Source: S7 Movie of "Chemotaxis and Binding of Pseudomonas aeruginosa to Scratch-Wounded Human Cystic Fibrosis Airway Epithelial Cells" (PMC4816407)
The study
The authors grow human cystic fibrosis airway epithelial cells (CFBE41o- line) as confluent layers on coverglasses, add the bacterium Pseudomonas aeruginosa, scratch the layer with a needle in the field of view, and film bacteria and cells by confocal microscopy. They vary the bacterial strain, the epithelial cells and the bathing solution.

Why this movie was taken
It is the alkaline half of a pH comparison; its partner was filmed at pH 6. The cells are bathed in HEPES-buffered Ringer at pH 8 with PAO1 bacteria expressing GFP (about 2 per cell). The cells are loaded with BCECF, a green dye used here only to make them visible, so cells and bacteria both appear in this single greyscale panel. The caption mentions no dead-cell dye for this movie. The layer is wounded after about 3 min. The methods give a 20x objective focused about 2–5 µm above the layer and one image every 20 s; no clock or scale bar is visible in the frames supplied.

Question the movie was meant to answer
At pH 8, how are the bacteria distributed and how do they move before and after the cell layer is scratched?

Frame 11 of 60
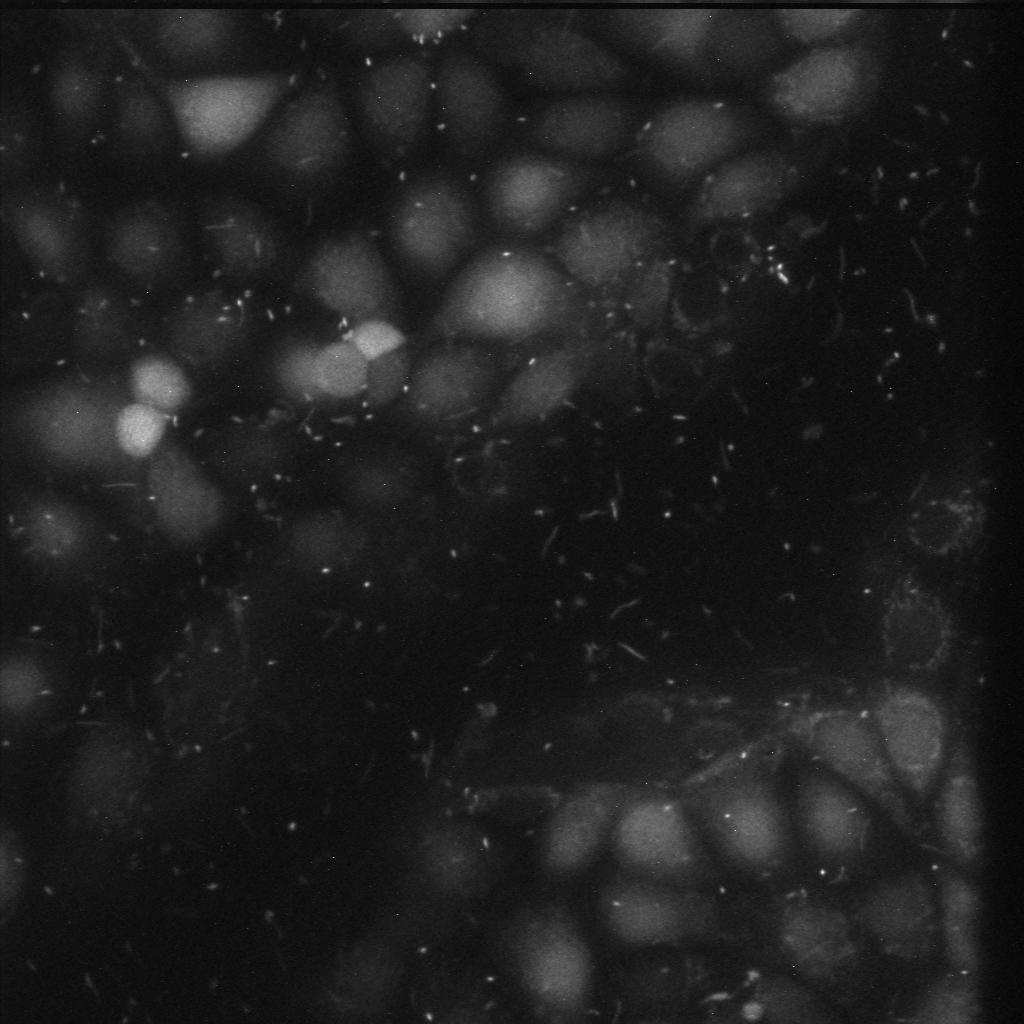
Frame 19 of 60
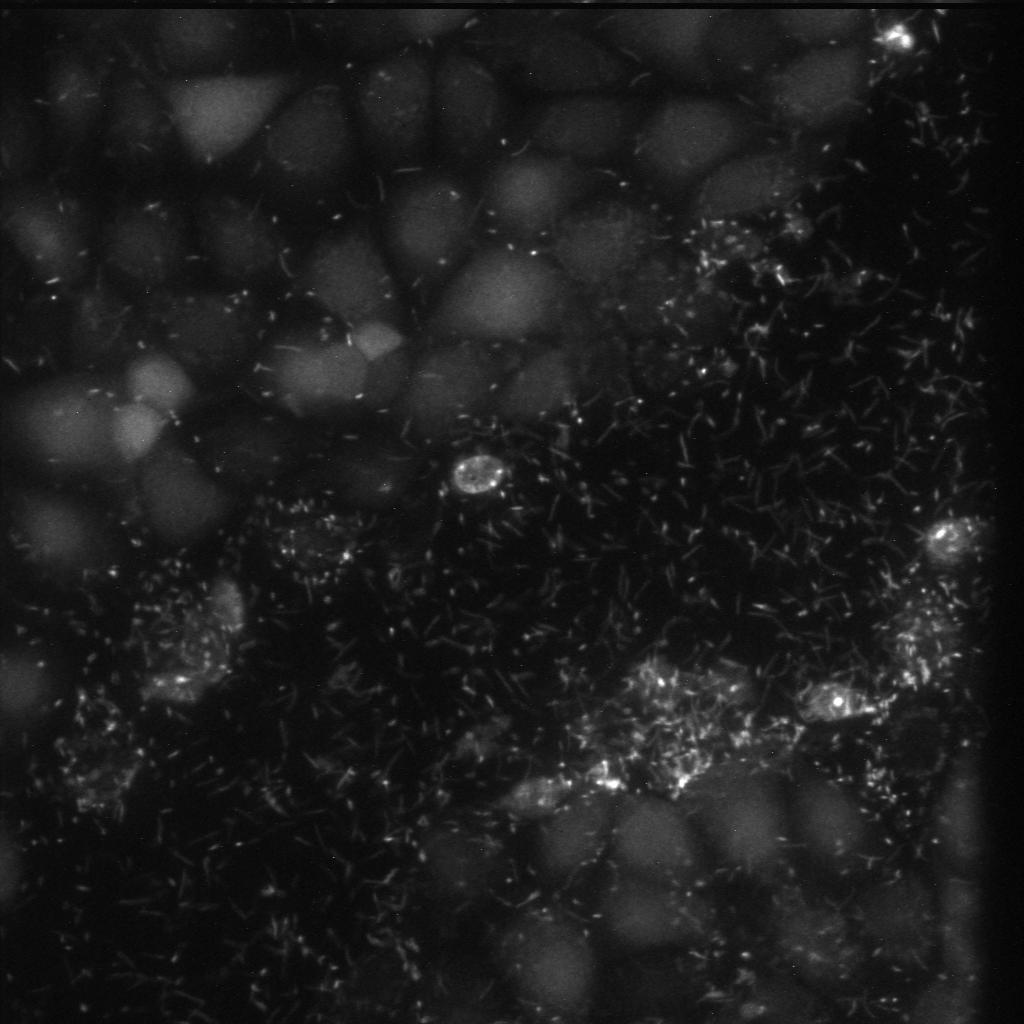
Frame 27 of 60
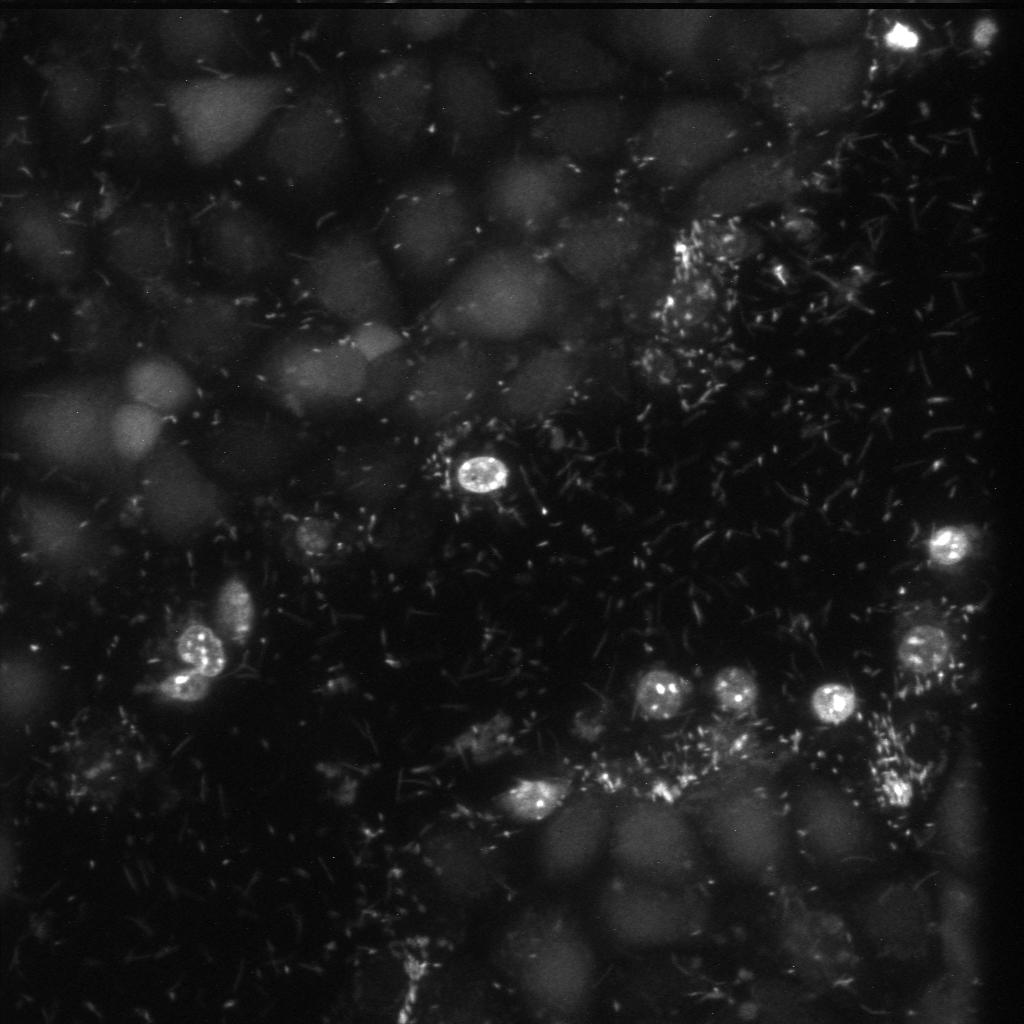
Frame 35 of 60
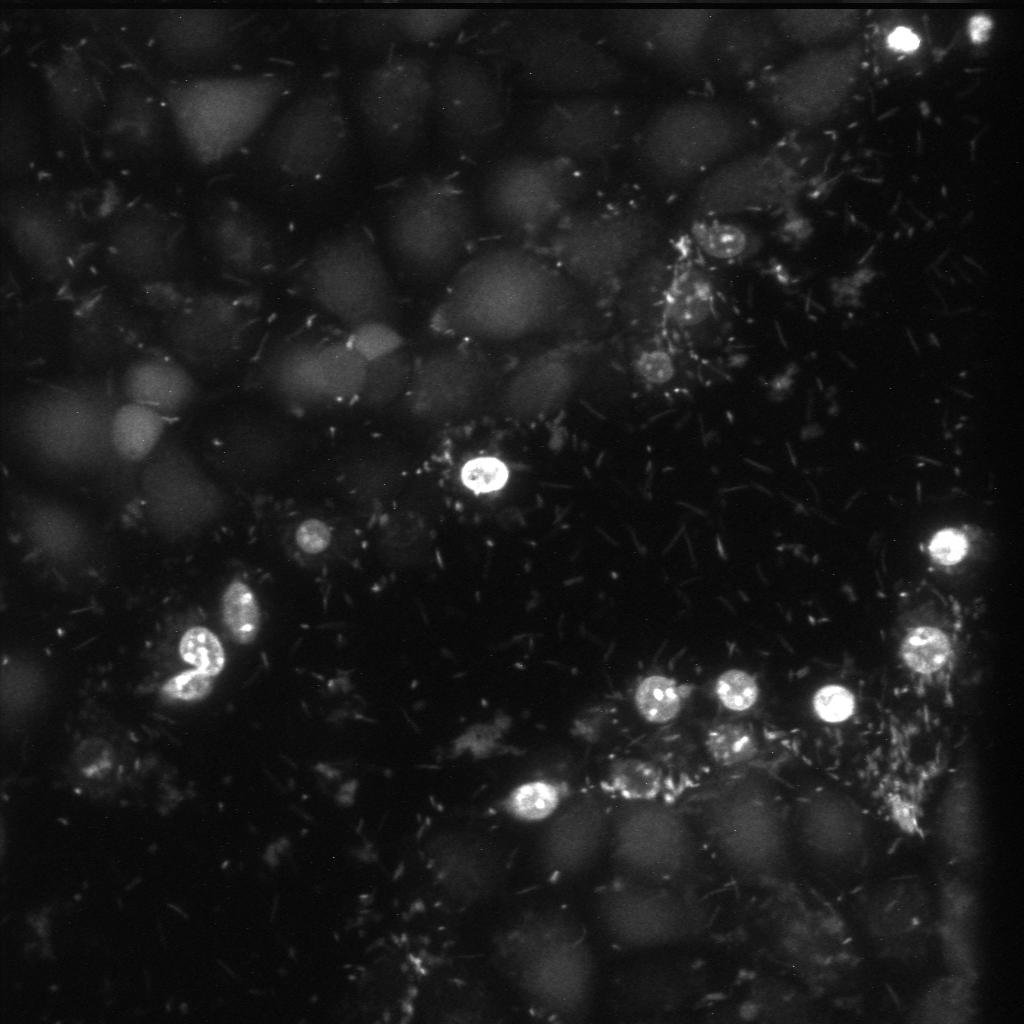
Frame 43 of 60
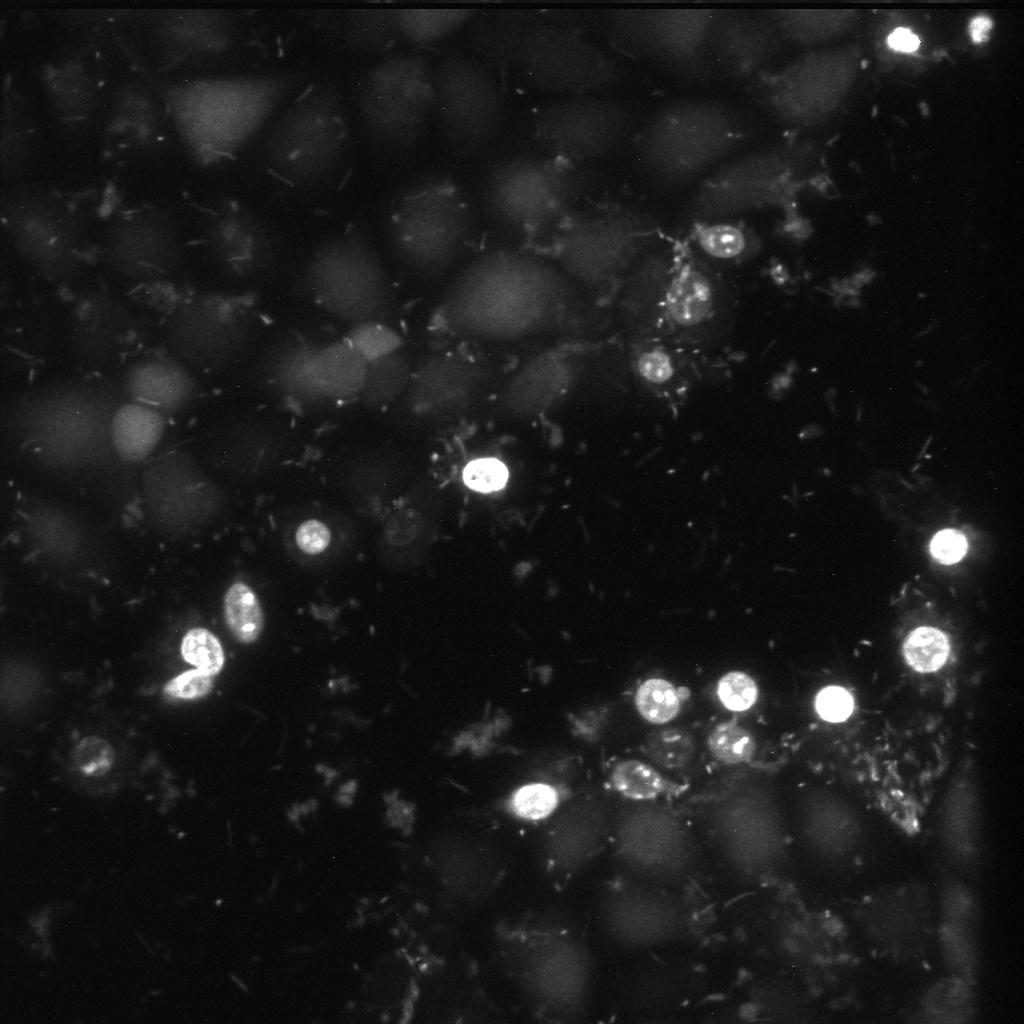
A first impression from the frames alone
Bacteria line a dye-empty ghost cell for minutes, then come to occupy its area, and no nucleus stains there. Seen: this cell loses BCECF between frames 11 and 12, then stands as a dark ring that bacteria stay out of (about frames 12-21) while dense swarms sit a cell or two away. A wedge packs along its side (24-31), spreads over the ghost's former area (about 33-41), and lasts to the end, with a tight oval whorl at its lower tip in frame 60. I see no stained nucleus at the ghost's own position, although the neighbour that emptied in the same interval shows one from about frame 46-48. Inference: small molecules may escape through lesions too small for bacteria, and a later failure of membrane or cortex may let rods into a compartment that then confines them. That would be a two-stage colonisation of dead cells, with the shell as a trap. The alternatives are a late leak attracting bacteria over the top, or the ghost detaching.

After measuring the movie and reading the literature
Bacteria fill one dead cell's outline late
In one of six wound-edge sites examined in this film, a cell that had lost its dye stayed almost free of bacteria for about three minutes, then filled with them up to its old outline around a small dark spot, without its nucleus brightening; the film cannot show whether they were inside it, on it, or on the glass beneath.

First, the limit: whether bacteria were inside this dead cell cannot be decided. The film has one optical plane and neither a membrane nor a nuclear marker. What follows is one cell, 1 of 6 wound-edge sites examined in this movie, and none of three testable companion movies repeats the whole sequence.

When the needle tears the layer, cells along its path lose their dye. This one, at the right end of the lower margin, empties between frames 11 and 12 and leaves a dim ring around a dark nucleus. For almost three minutes rods cover under 2% of its nuclear area, against 8-15% in open wound. But intact neighbours are just as empty, and two ghosts on the upper margin also gather rods late, so neither the quiet period nor the delay is special.

From about frame 20 rods appear on the side shared with a second ghost, already reached by frames 13-16, and spread rightwards. The ring's contrast is gone by frame 23. At the end, rods are dense just inside the old right border (49%), fewer just outside (24%) and sparse beyond (5%); some border signal was there before filling.

Two parts of the first description change. The area is not wholly occupied: averaged over frames 50-60, a void of 9 px radius within the old nuclear footprint holds no rods, emptier than any of 500 shuffled maps. It is intermittent, though: partly filled in frames 35-49, and seldom the emptiest spot in single frames. And the dense wedge's tip lies outside this cell's outline, at its neighbour's tail or in a gap. The missing stain holds: the void stays at grey 20-25 while neighbouring nuclei brighten; the stain itself is not named.

At pH 6 one ghost gains a late ring of rods around a void, but the ring overruns the old outline and the void is displaced. In S9 filling is diffuse. With tryptone, ghosts form and do not fill, which fits chemotaxis bringing the rods but does not test entry.

My best inference is that rods came to lie in or beneath this cell's remnant, around a surviving nucleus. Rods above it, or on glass left by a collapsed body, remain possible; a delayed breach is a minority reading. The source reports rods stuck to dead cells, live cells and glass, and could not separate them; Fig 4B shows this corner without comment. Dead-cell binding and spread inside living cells are known. What is left is a single-cell time course.

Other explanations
(a) Rods over the remnant, drawn by a late leak: about 25%. For: single plane focused above the layer; rods overlie part of the nuclear disc. Against: density falls at the old border; time-averaged void. No z data to test it.
(b) Body detached or collapsed, rods on exposed glass or residue: about 20%. For: ring contrast gone by frame 23; source reports rods stuck to denuded glass. Against: nucleus-sited void; no visible departure.
(c) Rods between cells or under the left ghost's tail: about 60% for the wedge tip only; does not explain filling to the right border.
(d) Focus or detection artefact for the filling as a whole: under 5%; intact-cell controls stay at 0-4% and filling precedes the frame 49-50 jump. Focus does affect void visibility.
(e) Void by chance: unlikely on 0 of 500 nulls, but stuck rods make frames dependent, and the position was chosen after looking.

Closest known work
Nearest: PMC4816407 (source, opened): same movie; rods swarm to dying cells and some stay on them. Left as new: the time course at one cell, with delay, one-sided filling to its outline and an unstained void.
PMC5158079 (opened by keyword passages): P. aeruginosa binds late apoptotic and necrotic cells and is engulfed with them by neighbours; same dead-cell tropism, but not minutes-scale filling of a punctured cell.
PMC8853526 (opened by passages): PAO1 spreads in the cytosol of living cells, PI marks later lysis; opposite order.
PMC6703432 (opened by passages): pilus-dependent dispersal within live epithelial cells; same difference.
PMC3406100, PMC5155295 (listings only): near-surface swimming at host cells; background.
None of my 7 searches found delayed entry from outside into a permeabilised cell; that is absence from a limited search.

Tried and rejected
Early exclusion as proof of a barrier: rejected, intact cells have equally few rods. Delay as peculiar to this ghost: rejected, two upper-margin ghosts also fill late. Wedge tip as this ghost's contents: rejected, outside the outline. Full occupation of the nucleus: rejected on the time-averaged void, which is itself intermittent. Confinement as a general feature of dead cells: rejected, S6 and S9 do not show it. High-pass correlation as a motility test: discarded, comparison regions hold static texture and clumps. S1 and S14 as repeats: not testable. My nuclear mask is slightly off the later void, so both are reported.

